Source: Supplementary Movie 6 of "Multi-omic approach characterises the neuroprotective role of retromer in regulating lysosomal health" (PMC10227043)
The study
The authors delete VPS35, a core subunit of the protein-sorting complex Retromer, in the human neuroglioma line H4, and compare lysosomes and related compartments in wild-type, knockout and rescued cells using proteomics, RNA sequencing and microscopy.

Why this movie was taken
It is a close-up of a wild-type H4 cell, the control for matching movies of VPS35 knockout cells. The cell was co-transfected with LAMP1-GFP (lysosomal membrane) and mCherry-LC3 (LC3 is an autophagy marker, found on autophagosomes and autolysosomes). Only the mCherry-LC3 channel is shown here, in red; the GFP and merged views are separate movies. Single panel, live spinning disk confocal at 37 °C, captured at about 2 frames per second. The printed clock runs from 0:00:00 to 0:05:01, read as about 5 min. Scale bar 1 µm. The paper used amino-acid-free starvation medium or full medium for live imaging; which one applies here is not stated.

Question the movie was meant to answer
How do mCherry-LC3 compartments in a wild-type cell behave over about five minutes, in shape, size, number and position?

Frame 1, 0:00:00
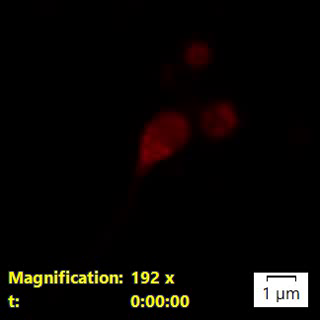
Wild-type H4 cells use autophagy to deliver cytoplasm to lysosomes, and mCherry-LC3 marks compartments on that route. LC3 is attached to lipid on the growing autophagosome membrane; after fusion with a lysosome, LC3 on the inner membrane ends up inside with the cargo. mCherry tolerates acid and resists proteolysis, so this channel alone cannot separate autolysosomes from autophagosomes. The matching LAMP1-GFP view can for the largest compartment: a LAMP1 rim encloses its mCherry-filled lumen, making it an autolysosome. Its two companions show only weak, blurred LAMP1, so their stage is open. Retromer retrieves membrane proteins from endosomes, so losing VPS35 may disturb lysosome composition and shape; this intact cell sets the baseline.

At the start, three main LC3 compartments lie close together. The largest, about 2 µm long, is filled with signal and drawn into a teardrop, with mCherry concentrated toward its narrow end. From that tip a very faint tail runs at least 3 µm. It is strongly LAMP1-positive, so the cell is drawing lysosomal membrane into a thin tubule holding little mCherry, probably by a motor on a microtubule; this could be part of lysosome reformation. The neighbour, about 1.2 µm across, is brighter at its edge than its centre, suggesting LC3 near the membrane or unlabelled cargo within. The third is smaller and round.

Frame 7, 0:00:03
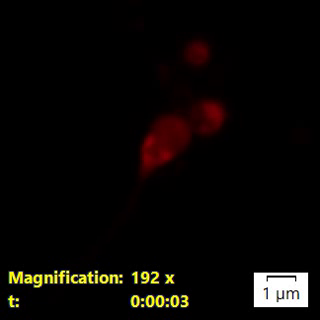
The wild-type cell brings two LC3 compartments into contact, or within the resolution limit of it, the position from which they could tether and fuse. The neighbour travels steadily about 0.4 µm toward the broad end of the large teardrop, closing the gap between them in 3 s, while the teardrop moves little. This averages about 0.13 µm/s, slower than typical motor runs on microtubules, so a motor working against drag or a tether is plausible; drift of the whole cell is unlikely because the third compartment stays put. They have not visibly fused, as each keeps its own outline and mCherry pattern.

Inside both, mCherry rearranges: it gathers into a crescent on the neighbour's far side and separates into distinct foci in the teardrop's narrow end. This suggests mobile clumps of cargo in the lumen, although rotation or LC3-rich patches of membrane could look similar. The tail persists, supporting a sustained tubule pulled from the narrow end.

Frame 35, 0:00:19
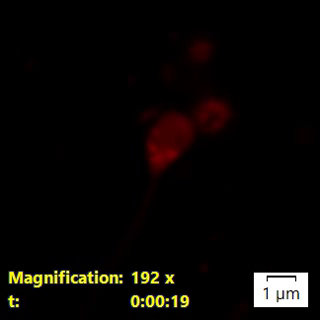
The wild-type cell keeps its two large LC3 compartments side by side for 16 s without visible fusion: each retains its outline, and a narrow dark gap separates them at the end. Proximity alone was not enough, so the earlier approach may have been a transient encounter. The neighbour's mCherry crescent redistributes into a patchy ring around a dim centre, while the teardrop's foci rearrange but stay in its narrow end. This favours mobile contents in the neighbour and retained cargo or membrane patches in the teardrop. The tail swings with the shifting tip, supporting a physical link between them.

Small LC3-positive structures move faster. An elongated one approaches the teardrop's flank, covering about 2 µm in the last 3 s, while a punctum nearby moves away by a similar distance. If each is the same object throughout, speeds near 0.7–0.9 µm/s suggest microtubule motors; neither delivery nor budding is visible. General dimming could reflect bleaching or focus, not degradation.

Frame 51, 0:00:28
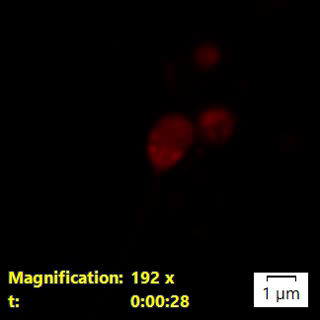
The wild-type cell appears to be relaxing the pull on its largest LC3 compartment. The pointed end shortens and blunts over these 9 s, turning the teardrop into an oval while its broad end hardly moves. Membrane tension would round a vacuole this way if a motor weakened or let go. The tail becomes fainter but is still traceable, so loss of focus is possible and scission is not shown. The foci stay at this end as it rounds, so the taper alone does not hold them there; they are probably dense cargo or anchored membrane patches.

In the neighbour, mCherry regathers into a cap within 2 s, shifts toward the teardrop, then spreads again, consistent with tumbling or mobile contents. After about 23 s the neighbour slides 0.3–0.4 µm along the teardrop, and the third compartment shifts similarly but less, perhaps through shared cytoskeletal or cytoplasmic movement. No fusion is visible. The small elongated structure disappears by 21 s; whether it fused or left focus is unclear.

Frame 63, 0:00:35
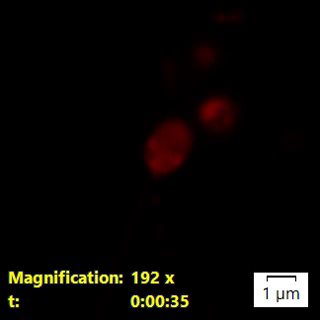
The wild-type cell is separating its two large LC3 compartments rather than fusing them. Over 7 s the neighbour moves about 0.35 µm away along the teardrop's broad end while the teardrop shifts about 0.2 µm toward its tail, widening the dark gap. Such slow, opposed movement, with the third compartment nearly still, argues against drift of the whole cell; separate motor pulls or cytoskeletal forces are more likely, and any tether between the two was weak or reversible.

The teardrop keeps a small pointed tip, and the faint tail is still traceable. Its shift in that direction suggests the pull persists, so the earlier relaxation was probably partial, without scission. Its foci blur but remain at the tip end.

The neighbour's mCherry gathers into a cap by 30 s and largely stays there, so its contents tumble less than before. A dim elongated LC3 structure appears beyond the third compartment by 31 s and lingers, having arrived or come into focus. The third compartment dims, perhaps through defocus or bleaching.

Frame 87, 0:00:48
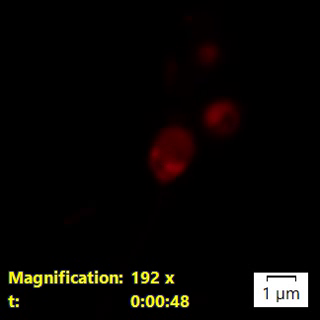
The wild-type cell now holds its two large LC3 compartments apart with little further separation. The teardrop stays almost still until about 41 s, then slips roughly 0.25 µm toward its narrow end. The neighbour mostly jiggles back and forth, ending about 0.2 µm away, and the gap widens only slightly. Weak, competing motor pulls or cytoskeletal jostling could explain this. As the teardrop turns slightly, its tip and faint tail swing sideways together, further supporting a lasting physical link without visible scission.

Inside the teardrop, mCherry resolves into a large patch on one flank of the narrow end and a smaller one opposite, with a dark spot between. Dense cargo may be settling there, although rotation or refocusing could sharpen the same pattern. The neighbour keeps its cap facing the teardrop around a dark pocket, probably unlabelled contents.

The elongated LC3 structure beyond the third compartment compacts to a punctum by 39 s, then fades. Faint LC3 signal beside the teardrop's broad end around 44–46 s is too brief to tell a tubule from a passing carrier.

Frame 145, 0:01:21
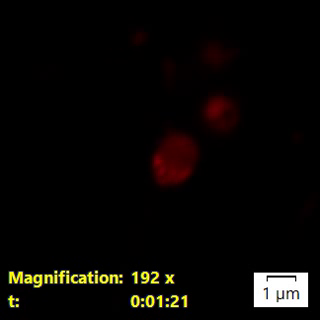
The wild-type cell eases the pull on its largest LC3 compartment but does not let go of the tubule. Over 33 s the compartment rounds slightly, loses its pointed tip and shifts about 0.2 µm. Its tail weakens in mCherry by 75 s and can hardly be seen at 81 s, yet the matching LAMP1-GFP view shows the tubule unbroken throughout, only dimmer near its base. A weaker pull on a lasting tubule therefore fits better than motor release or scission; the mCherry loss probably reflects less label in the tubule or slight defocus.

The compartment's bright mCherry spreads into a crescent, blurs, then separates into several foci along the rounded end and one flank. The foci stay at this end without the taper and lie close to a compact LAMP1-rich body, so they are better explained by that membrane-rich body than by material trapped by shape.

The neighbour holds its cap toward this compartment and does not fuse, so its contents have largely stopped tumbling. The third compartment dims and blurs, probably through defocus. Elongated LC3 carriers, also LAMP1-positive, pass the largest compartment with no visible delivery, while a small punctum beyond it, if the same one, moves about 0.7 µm out and back, suggesting alternating motor pulls.

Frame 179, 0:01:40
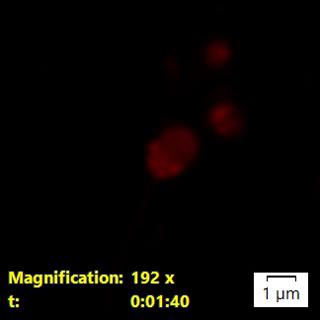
The wild-type cell pulls harder again on its largest LC3 compartment through the same tubule. The tail becomes traceable in mCherry by 84 s, the compartment stretches to about 2.3 µm along it by 90 s, then shortens and rounds by 100 s with a roughly 3 µm tail still visible. Pull on the tubule therefore rises and falls without scission, as expected if motors engage intermittently.

The foci stay at the tail end through this cycle. By 100 s they fill a patchy lobe that bulges from one flank, against a smoother, dimmer rounded part. In the matching LAMP1-GFP view the bulge coincides with a solid LAMP1-rich body lying against the rim of the round lumen. It could be packed internal membrane or small lysosomes docked on the outside, which light microscopy at this scale cannot separate.

The third compartment seems to grow a faint extension around 84–93 s. A separate LAMP1-positive carrier lies across it and moves off at this time, so the extension is probably that carrier rather than a tubule. The neighbour drifts about 0.3 µm away, still unfused, its cap becoming patchier.

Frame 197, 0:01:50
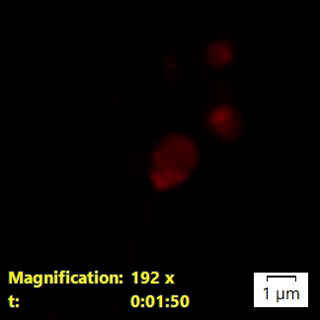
The wild-type cell briefly deforms its largest LC3 compartment at a second point, then restores the single axis of pull along the tail. By 101–103 s the flank lobe sharpens into a corner, with a nearly straight edge running to the tail end. The LAMP1-rich body sits exactly in this corner in the matching LAMP1-GFP view, so the body itself may be tugged by a motor or membrane contact, or may be stiff enough to push out the outline. The corner rounds off by 105 s, and the compartment then lengthens slightly toward the tail, its body shifting about 0.3 µm that way. The faint tail shifts with its base, so the two still appear connected.

As the corner relaxes, the foci leave the flank and gather in the tail end by 108–110 s, and the LAMP1-rich body slides the same way. The mCherry patches and this body therefore move together along the rim while the smooth lumen keeps its shape.

The neighbour stays unfused and nearly in place, its patchy cap gathering again on one side. The third compartment now looks brighter at its rim, perhaps through refocusing.

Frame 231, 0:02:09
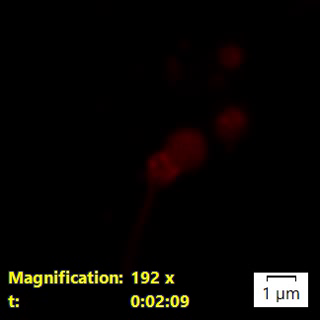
The wild-type cell abruptly pinches its largest LC3 compartment into two unequal parts. For about 15 s it stays oval, its mCherry foci sliding along the rim of the tail end; then, between 125 and 129 s, a waist forms. A smooth, dimmer lobe about 1.4 µm wide moves away from the tail, while a patchy lobe about 1.1 µm wide stays at its base. The neighbour and third compartment barely move in those seconds, so shared drift cannot explain the split. In the matching LAMP1-GFP view the rim of the smooth lobe runs through the waist into a funnel that feeds the tail, while the LAMP1-rich body now protrudes beside the funnel. A continuous compartment stretched between opposing pulls therefore fits best; scission is not shown.

The tail brightens two- to threefold in mCherry within about 2 s while its LAMP1 signal hardly changes. Better focus would raise both, so labelled lumen or LC3 is probably being squeezed or drawn into the tubule. The neighbour's cap turns away from the large compartment, so its contents remain mobile.

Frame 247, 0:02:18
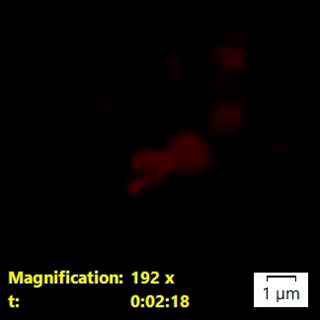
The wild-type cell now reels in the tail of its largest LC3 compartment. The far end, previously beyond the field, comes into view by 130 s; the tail holds at about 2.4 µm until 132–133 s, then shortens to roughly 1 µm by 135 s, brightening, thickening and gaining a bulb at its tip. LAMP1 shortens with mCherry, so the tubule itself is retracting rather than losing its contents. Recoil after a motor or anchor let go of the far end would shorten it this way, with membrane and contents gathering in the stub and no severed piece in either channel. The stub stays attached and swings sideways by 138 s.

The patchy lobe stretches to about 1.4 µm, so it and the stub form two prongs. The matching LAMP1-GFP view shows that they differ: one is the solid LAMP1-rich body, while the stub and its funnel are a membrane-bound extension of the smooth lobe, whose rim runs into it through the waist. The smooth lobe stays round and nearly still, so slack is being taken up on the tail side.

The neighbour blurs and dims, probably through defocus.

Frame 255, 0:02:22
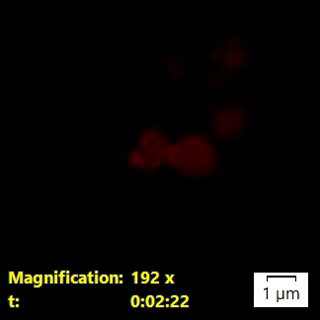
The wild-type cell gathers the remnant of the tail into a compact bulb and folds it against the patchy lobe, while the waist of its largest LC3 compartment narrows to a thin bridge. By 140 s the stub is a bright bulb on a slender stalk, and by 142 s it has swung about 0.8 µm to the patchy lobe's side. Continued recoil of slack membrane fits, though the fast swing could also reflect a motor pull or the whole tail end rolling about the bridge.

The patchy lobe loses its elongated shape and shows mCherry around a dim centre. In the matching LAMP1-GFP view this is the solid LAMP1-rich body, now perched on a membrane-bound pocket that holds the bulb. The pocket's outline joins the rim of the smooth lobe through the bridge, and mCherry crosses it, so the bridge is probably an open neck of one compartment rather than a contact between two. The smooth lobe shifts about 0.2 µm away, with an mCherry-rich point facing the bridge, as expected of a neck under tension. Scission is not shown.

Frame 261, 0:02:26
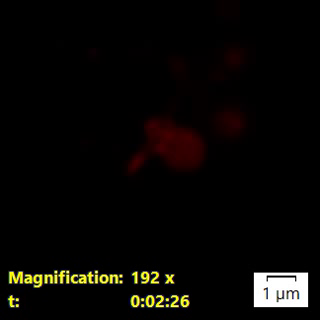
The wild-type cell reverses the pinch in its largest LC3 compartment and draws the folded tail remnant out again. Within about 2 s the smooth lobe moves roughly 0.4 µm back toward the patchy lobe and the thin bridge broadens, so the constriction was not a committed division; recoil of a continuous neck once opposing pulls eased would do this.

The bulb hardly shifts while the lobes move away from it, and by 143 s it has stretched into a rod about 0.8 µm long on a thin, dim stalk. Its far end is therefore probably held again by a motor or anchor. By 146 s the stalk is very faint in mCherry, but its LAMP1 outline stays whole, so it has not been cut.

The cell also starts a second tubule that mCherry barely reports. In the matching LAMP1-GFP view a bud leaves the LAMP1-rich body on the face away from the tail at 142–143 s and by 146 s has become a thin stalk about 1.4 µm long with a bulb at its tip. This adds a pull in a new direction.

A slender LC3 carrier, also LAMP1-positive, appears between the neighbour and third compartment around 144 s, then fades without visible delivery.

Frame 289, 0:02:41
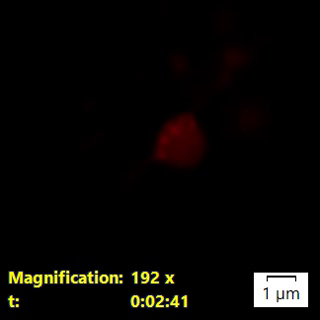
The wild-type cell restores its largest LC3 compartment to one smooth outline while extending a second tubule from the other end. The old stalk brightens into a continuous thick tail by 148 s. Between 151 and 156 s the lobes close into a teardrop and the tail becomes thin and faint in mCherry, still leaving the same corner at 161 s. Labelled contents probably flowed from tail to body as tension changed, because the LAMP1 tubule keeps its length. The foci stay along one flank instead of spreading through the smooth lumen, beside the LAMP1-rich body.

The second faint thread runs from the opposite end toward the third compartment, with an mCherry punctum on it at 151 s. In the matching LAMP1-GFP view it is a tubule that extends to about 3.5 µm by 157 s, and the compartment's corner points along it, as expected of pull. At about 149 s the LAMP1 bulb at its tip parts from it and moves on, leaving a gap, while the tubule remains. This looks like release of a small lysosomal vesicle, although a carrier that had merely been touching the tip is not excluded; mCherry does not show the bulb. The neighbour moves about 0.7 µm away and dims, unfused.

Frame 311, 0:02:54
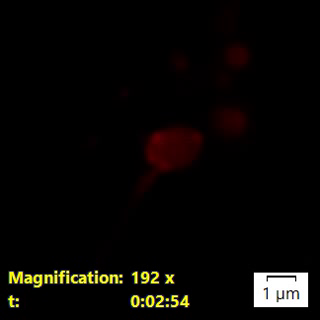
The wild-type cell pulls its largest LC3 compartment from two opposite ends, then loses one pull. By 167 s the second tubule is continuous from the compartment's pointed corner as far as the third compartment; in LAMP1 it runs past that compartment, so it is not a tether to it. Between 167.3 and 168.4 s it snaps back: mCherry leaves a bright stub less than 1 µm long, then only the corner, and the LAMP1 tubule loses about 2 µm in about 1 s. That is elastic recoil, faster than most motors walk, as expected when a far-end attachment fails. The corner collapses over the next few seconds, and the body shifts about 0.4 µm toward the original tail, ending as an oval lying across it: one side of a tug-of-war has won.

The tail meanwhile lengthens to nearly 4 µm, its far end advancing at roughly 0.4 µm/s, a pace motors could produce. Its base thickens into an mCherry-filled funnel with a LAMP1 rim, so lumen is being drawn into it. The foci leave the single flank and spread around the rim, and the LAMP1-rich body moves with them, so neither is fixed in place. The neighbour moves back about 0.7 µm, still unfused.

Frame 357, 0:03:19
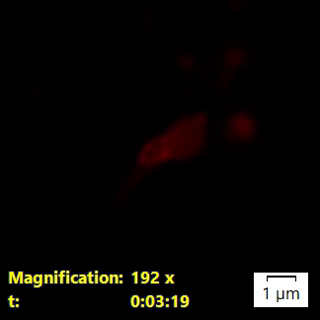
The wild-type cell stretches its largest LC3 compartment again and divides it into a patchy part at the tail and a smooth lobe beyond. Until about 186 s it stays about 2 µm long while the tail's base broadens. From about 177 s a third thin tubule leaves a side corner at the LAMP1-rich body; it is about 1.5 µm long at 182–187 s and gone by 191 s, so this third pull lasts some 10 s. By 191 s a corner reappears opposite the tail, and the body reaches nearly 3 µm by 199 s, as expected if pull resumed at both ends. No thread is visible at that corner.

As the body lengthens, mCherry forms a bright band between the lobes by 191–195 s; by 199 s the patchy part looks like a ring around dim contents, with a slight waist. The LAMP1-rich body lies at this boundary, beside a funnel that still joins the smooth lobe to the tail, so the body narrows the neck without visible scission.

The tail then recoils: it drops from about 3 µm to 1.4 µm in mCherry, and LAMP1 loses at least 1.5 µm, between two successive images near 199 s. Sudden loss of the far anchor fits; slow retraction or defocus does not. The neighbour ends about 0.4 µm farther away, unfused.

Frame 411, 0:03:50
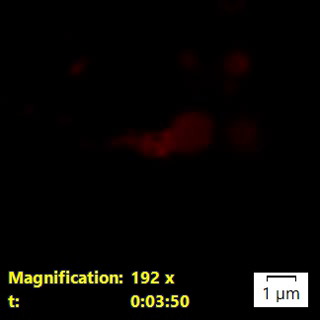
The wild-type cell swaps the direction of pull on its largest LC3 compartment, drawing a new tubule from the patchy end as the old tail goes. The old tail extends to about 2 µm by 209 s, when a second, short projection has appeared from a corner of the same end. The two coexist until about 221 s, so this is not one tail swinging round. At 215–216 s the old tail loses about 0.8 µm within a single image interval in both channels, and the stub then folds into the patchy end by 223–224 s. Recoil and reabsorption therefore fit, rather than scission or defocus. By 224 s only the new tubule remains, about 1.5 µm long, and the patchy end has turned into line with it, as expected if motors engaged another microtubule. The new tubule is bright in mCherry but weak in LAMP1, the reverse of the old tail, so it is probably wider and filled with lumen.

The smooth lobe's far corner rounds off between 219 and 224 s, suggesting that the opposing pull eased. The waist remains, with the LAMP1-rich body and the foci still on its tubule side, as before without visible scission.

A compact LC3 carrier appears by 219 s, away from these compartments, and lingers nearby. The neighbour's brightness rises and falls, probably through focus, without fusion.

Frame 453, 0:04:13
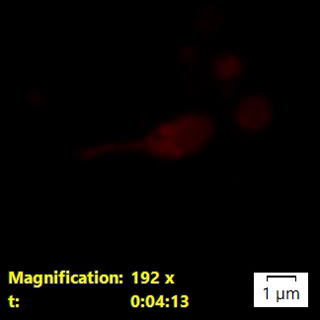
The wild-type cell lengthens the new tubule on its largest LC3 compartment while drawing the two lobes back into one teardrop. The bright part of the tubule grows gradually from about 1 to 2.2 µm, roughly 0.05 µm/s. Its LAMP1 signal advances with the mCherry, so a thicker stretch of membrane is extending, not only contents flowing into a finished tube. A faint thread already lies ahead of it, either a thinner leading part of the same tubule or a separate structure on the same track. The pace is slow for a free motor run and suggests pull against drag or limited membrane supply. Its gentle bend suggests a curved microtubule track.

The waist fades by about 245 s without the lobes parting, so this constriction too was reversible. The foci nevertheless stay around dark spots at the tail end, where the LAMP1-rich body remains against the smooth lumen, so losing the waist does not mix the two regions.

The neighbour sharpens into a round body, probably by refocusing, and moves about 0.8 µm, still unfused. Even when sharp it shows little LAMP1, so it may be an autophagosome or an early, LAMP1-poor autolysosome.

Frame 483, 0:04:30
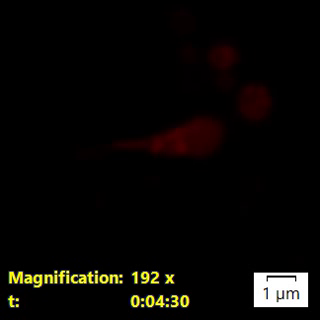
The wild-type cell withdraws the bright tubule again, leaving a very faint thread along its former path. The bright part shortens from about 2.2 to 1.3 µm between 255 and 261 s, then stays near that length. LAMP1 retreats with mCherry, and the bright end lifts off the line of the thread as it goes, so the tubule itself retracts, rather than label simply draining back through a tube that stays put. At about 0.15 µm/s this is slower than the sudden recoils seen earlier, and a motor slipping back against membrane tension fits. The thread, also weakly LAMP1-positive, still runs to about where the bright end had been; it may be a thin strand still held at its far end or a separate tubule.

Meanwhile the body stretches to about 2.7 µm, its broad end moving roughly 0.4 µm away from the tail. A slight waist at 261 s smooths into a long taper by 270 s, consistent with continued pull on a continuous compartment. The foci rearrange around dark spots but stay at the tail end.

The neighbour and third compartment shift together by about 0.3 µm, suggesting shared cytoplasmic or cytoskeletal movement. The neighbour's cap reappears by 256 s and spreads out by 264 s, showing mobile contents or rotation; it remains unfused.

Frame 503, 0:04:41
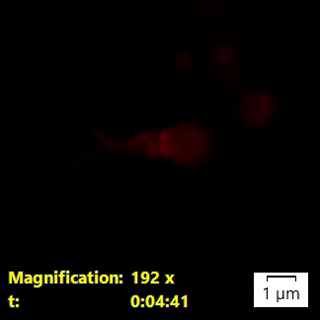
The wild-type cell draws its largest LC3 compartment along the tail, whose tubule then takes a second direction. The body slips about 0.3 µm toward the tail between 274 and 275 s, then more slowly to about 0.5 µm. Its opposite corner rounds by 279 s, fitting easing of an opposing pull while the tail stays engaged. From about 279 s the bright tubule's end swings away from the faint thread, and by 281 s it forms a side arm about 0.7 µm long while the thread still points along the old path. Both arms carry LAMP1, so both are lysosomal membrane. A second motor pulling onto a crossing microtubule could make a true fork; a separate tubule left lying on the old track would look similar.

mCherry-rich foci advance with the tail base around dark spots, and the smooth lobe rounds up behind them with a slight waist. The LAMP1-rich body again marks this boundary, without scission.

The neighbour shifts about 0.25 µm, still unfused. The third compartment dims while a punctum beside it brightens, probably through focus.

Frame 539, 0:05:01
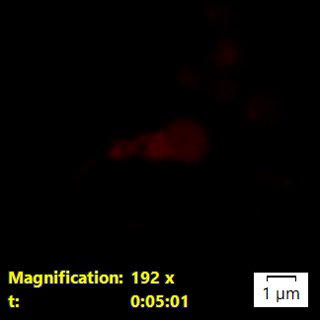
The wild-type cell reels in the bright tubule of its largest LC3 compartment. The tubule swings and straightens but stays long until about 292 s, then shortens by roughly 0.9 µm, mostly within 5 s, hooking at 294 s and ending as a bulb on a thick, beaded neck. Recoil after the far motor or anchor let go fits. In the matching LAMP1-GFP view the bulb is a LAMP1-bounded pocket filled with mCherry, so slack membrane and contents have gathered at the tip. Beads could be cargo entering the neck or membrane pearling; scission is not shown.

The faint thread along the old path outlasts this retraction in both channels, with a dark gap before the bulb, so it is more likely a separate or severed tubule than a living arm of a fork. Foci and dark spots extend into the neck while the broad lobe stays smooth.

The neighbour's cap faces away from this compartment at 291 s, then it dims sharply, probably through defocus. A small ring-like LC3 compartment becomes clearer beside the third.

Over five minutes, this cell repeatedly stretches, constricts and tubulates its largest compartment, with no visible fusion with the neighbour and no division of the large body.

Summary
Autophagy delivers cytoplasm to lysosomes. mCherry-LC3 marks autophagosomes and persists in autolysosomes; the matching LAMP1-GFP view shows that the largest compartment has a lysosomal rim, so it is an autolysosome. The wild-type cell keeps reshaping it, probably through microtubule motors pulling against membrane tension. A LAMP1-rich tubule leaves one end from 0:00 and persists unbroken, while the body alternates between teardrop and oval. At 2:09 the compartment pinches into a smooth lobe and a patchy tail end, and at 2:12–2:15 the tubule recoils. The waist narrows to a thin bridge by 2:22, then the pinch reverses and one outline is regained by 2:41. A second tubule grows from the opposite end from about 2:23 and snaps back in about 1 s at 2:47; a third appears briefly at 2:57–3:07. The body stretches to nearly 3 µm by 3:19, when the tail recoils abruptly; after a further recoil at 3:35 a new tubule replaces it. That tubule lengthens to 4:14, retracts, turns in a second direction, and recoils to a beaded neck and bulb by 5:01. No fusion with the neighbour or division of the large body is visible.

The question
The movie answers this partly. Shape changes most: the largest compartment repeatedly stretches, constricts and tubulates (2:18, 3:19, 5:01), while the neighbour and third compartment stay roughly round. The large body is usually about 2–3 µm long, with no sustained growth or shrinkage; its neighbour stays near 1 µm. Three main compartments persist, but small carriers enter and leave focus, so total number is uncertain. From 0:00 to 5:01 all three shift about 0.7–1.3 µm in broadly the same direction, probably including shared drift, while carriers move faster. Bleaching and defocus prevent reading dimming as degradation. In the matching VPS35-knockout movies, images taken at intervals show a cluster of large LC3 and LAMP1 compartments without a comparably long tubule on the largest; one cell of each kind cannot establish the difference.

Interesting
1. mCherry foci and dark spots stay mostly in the tubule-bearing end (0:48, 3:19, 5:01), where LAMP1-GFP shows a compact, filled body that slides along the rim. When the compartment pinches (2:09–2:26), the smooth lobe's LAMP1 rim runs through the neck into the tail, so lobe and tail probably share one membrane and the body sits beside them. It may be packed internal membrane or docked small lysosomes. Photobleaching the lumen would test continuity, and correlative electron microscopy would identify the body.

2. The tubules differ in content. The first is rich in LAMP1 and poor in mCherry until the pinch, when mCherry enters it within 2 s (2:08); the last carries much mCherry and little LAMP1 (3:50–4:14). Taut thin tubules may exclude lumen that wider ones hold. In U2OS cells treated with a VPS34 inhibitor, over 90% of LAMP1 tubules also contained the mCherry signal of mCherry-LC3 (PMC4585463), so mCherry marks their autolysosomal origin. I am confident of the contrast, less of its cause; a luminal dye and lipidation-deficient LC3 would help.

3. Abrupt recoils (2:12, 2:47, 3:19, 3:35) remove roughly 1–2 µm of tubule in one to a few seconds, and deep constrictions reverse, so pulling often fails without cutting. One release may succeed: in LAMP1-GFP a small bulb leaves the second tubule's tip at 2:29, unseen in mCherry. Reformation tubules in other cells are pulled by kinesin KIF5B and give small LAMP1 vesicles by scission (PMC6697732), but a passing carrier is not excluded. Tubulin imaging with acute motor inhibition would test pulling; imaging dynamin-2 would test cutting.

